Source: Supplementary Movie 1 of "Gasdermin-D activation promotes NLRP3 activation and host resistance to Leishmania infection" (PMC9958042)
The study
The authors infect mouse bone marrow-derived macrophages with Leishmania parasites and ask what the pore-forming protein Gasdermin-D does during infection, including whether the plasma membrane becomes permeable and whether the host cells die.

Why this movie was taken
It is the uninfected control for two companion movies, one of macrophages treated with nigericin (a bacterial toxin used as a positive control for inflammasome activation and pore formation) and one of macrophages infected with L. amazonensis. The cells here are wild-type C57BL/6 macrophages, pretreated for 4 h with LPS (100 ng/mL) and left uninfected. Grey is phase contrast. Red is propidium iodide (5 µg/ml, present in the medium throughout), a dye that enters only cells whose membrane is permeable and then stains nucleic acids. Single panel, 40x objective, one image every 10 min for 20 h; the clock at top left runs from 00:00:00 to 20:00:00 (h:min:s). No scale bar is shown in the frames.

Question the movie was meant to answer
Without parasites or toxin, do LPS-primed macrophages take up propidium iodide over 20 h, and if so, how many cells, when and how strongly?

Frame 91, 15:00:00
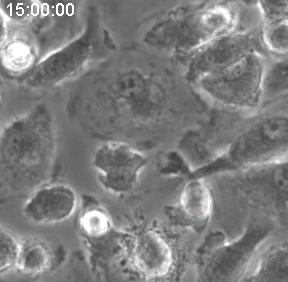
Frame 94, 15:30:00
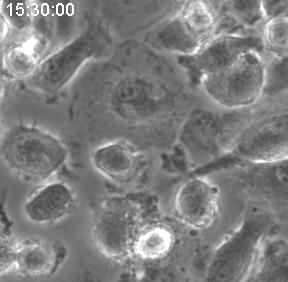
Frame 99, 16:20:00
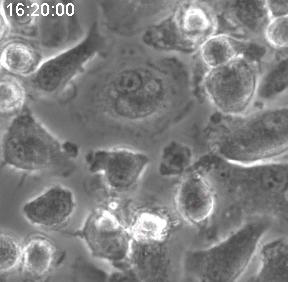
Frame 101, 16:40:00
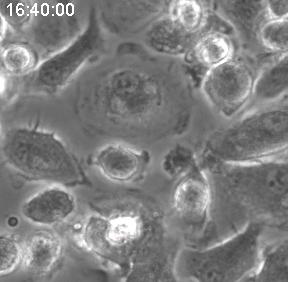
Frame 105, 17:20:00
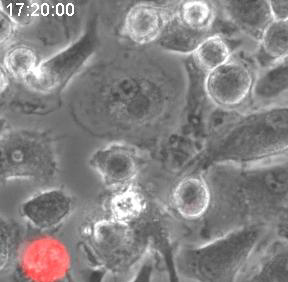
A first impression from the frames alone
Confined propidium iodide signal precedes abrupt contraction by hours. Seen: a faint tint flickers at one end of an attached, shape-changing cell from 14:40 and recurs from 16:10. It strengthens by 18:30-18:40. Only at 19:10-19:20 does the cell round, turn knobbly and gain a fringe, after which the signal sharpens into a spot. Established: a lytic breach normally stains the nucleus strongly, and caspase-opened pannexin-1 channels pass some small dyes but largely exclude propidium iodide. Inference: the cell may have a small or repeatedly repaired leak before it fails. Alternatively it holds stained nucleic acid in a vesicle, perhaps from eaten debris, which condenses as the cell rounds. A confined dye signal leading the shape change by about 4.5 h is unexpected in an untriggered control.

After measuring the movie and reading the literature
Faint death-dye staining before one cell collapses
In one of the untreated macrophages a faint, confined death-dye signal rises over about three hours before the cell shrinks and blebs; similar slow dim staining is seen in at least eight nigericin-treated cells, so it is probably an ordinary slow dye build-up in a failing cell, though where in the cell the dye sits was not tested.

This rests on one cell, and the tests that would decide its cause cannot be run here: there is no nuclear or lysosomal label, no z-stack, no dye-free control and no raw fluorescence.

What is seen: the macrophage at the tip of the long diagonal cell gains a weak, confined propidium signal before it collapses. Colour is wholly absent from the first 88 frames. The start claimed at 14:40 is a single compression block of value 5; sustained signal begins at 16:30-16:50 and is clear by 18:30. The cell is smooth at 19:10 and fringed and knobbly at 19:20. The reliable lead is 2.5-3 h. The flicker is weak evidence of anything: the signal vanishes when the cell spreads, and another movie shows an isolated one-frame drop-out.

Is it unusual? A lytic death in the same movie saturates a 55-pixel disc within two frames, so this is a different event. But at least eight nigericin-treated cells show slow, confined, dim staining, with no abrupt step by 20 h. In one of the eight the red clearly fills a nucleus-like oval visible before staining; in a second this is plausible; six were not tested. Dim staining does not foretell death: none of those eight stepped up, only one of six lysing cells had a sustained prior signal, and a second cell in Movie 1 contracts first and reddens about an hour later.

The simplest account, at about even odds, is slow sub-lytic dye entry into the nucleus of a cell entering apoptosis-like death, with shrinkage concentrating the dye (peak 26 to 83 at similar area). Against it, the patch lies beside a darker zone that may be the nucleus. Eaten debris or endocytic build-up is a real rival: the cell touches a shedding neighbour at 15:20, and a bright ring sits at its edge at 16:00-16:30. A resealing leak is not supported.

The paper reports weak staining only with infection and plots a non-infected baseline. Gradual perforation with a low-dye stage is known in secondary necrosis, as is dye entry separate from rupture after nigericin. What remains new is one untriggered track. Its use is a modest caution: with dye present throughout, faint staining can accumulate without parasites.

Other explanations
1) Stained nucleic acid in a phagosome or lysosome, or slow endocytic dye build-up (about 30%). For: eccentric patch beside a dark centre; a neighbour shrinks and sheds fragments from 15:00, and the teardrop cell stretches onto it at 15:20 (frames 91-93); a small phase-bright ring sits at the cell edge in frames 97-100, just as sustained signal starts. Against: no engulfment of a red body seen; 1 of 8 Movie 2 cells stains a pre-existing nucleus-like oval. 2) Repeatedly opening and resealing leak (about 5%): bound dye should not vanish and return within 10-20 min; the drop-outs coincide with spreading. 3) Display or compression only (about 5%): likely for frames 89, 91 and 98-99; frames 112-121 are too strong for it. 4) Red fragment or second cell above or below (about 10%): the final patch looks like a distinct bright ball, and there are no z-stacks. Autofluorescence cannot be tested without a dye-free movie.

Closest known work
Nearest, opened: PMC8720079: in dying L929 cells perforation during secondary necrosis is gradual, with a sub-lytic phase and a low nuclear-dye stage before full staining. Same: dim graded staining before terminal failure. Different: anti-Fas trigger, fibroblast line, other dyes, flow cytometry. Opened: PMC12501301: nigericin-treated THP-1 cells take up PI within 1 h, antibody entry (large rupture) comes much later, and short permeability is survivable. Different: triggered, population data. Opened: source paper PMC9958042: weak PI staining with infection. Left as new: only one untriggered macrophage track in which dim dye precedes blebbing by about 2.5-3 h. Not opened, search abstract only: PMC8748731 (gasdermin pores open and close in tens of seconds); PMC12697764, PMC6288192, PMC6797504 (secondary necrosis and gasdermin E).

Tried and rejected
Dim signal as a herald of death: rejected. In Movie 2, 8 of 8 traced dim cells made no abrupt step by 20 h, and only 1 of 6 traced lysing cells had sustained prior signal. Opposite order in a second Movie 1 cell. Ten-frame codec cycle for drop-outs at 101 and 111: undecided in Movie 1 (median ratio 0.34, n = 2), absent in Movies 2 and 3 (1.00, 0.96); Movie 3 frame 61 loses nearly all dim red in one frame, so isolated drop-outs do occur and could explain part of the flicker. Engulfment of a red body: looked for, not seen, but 10-min spacing could miss it, and a bright ring at the edge in frames 97-100 is unexplained. Missing tests: nuclear label, dye-free control, z-stacks, raw 16-bit data, genotype comparison.

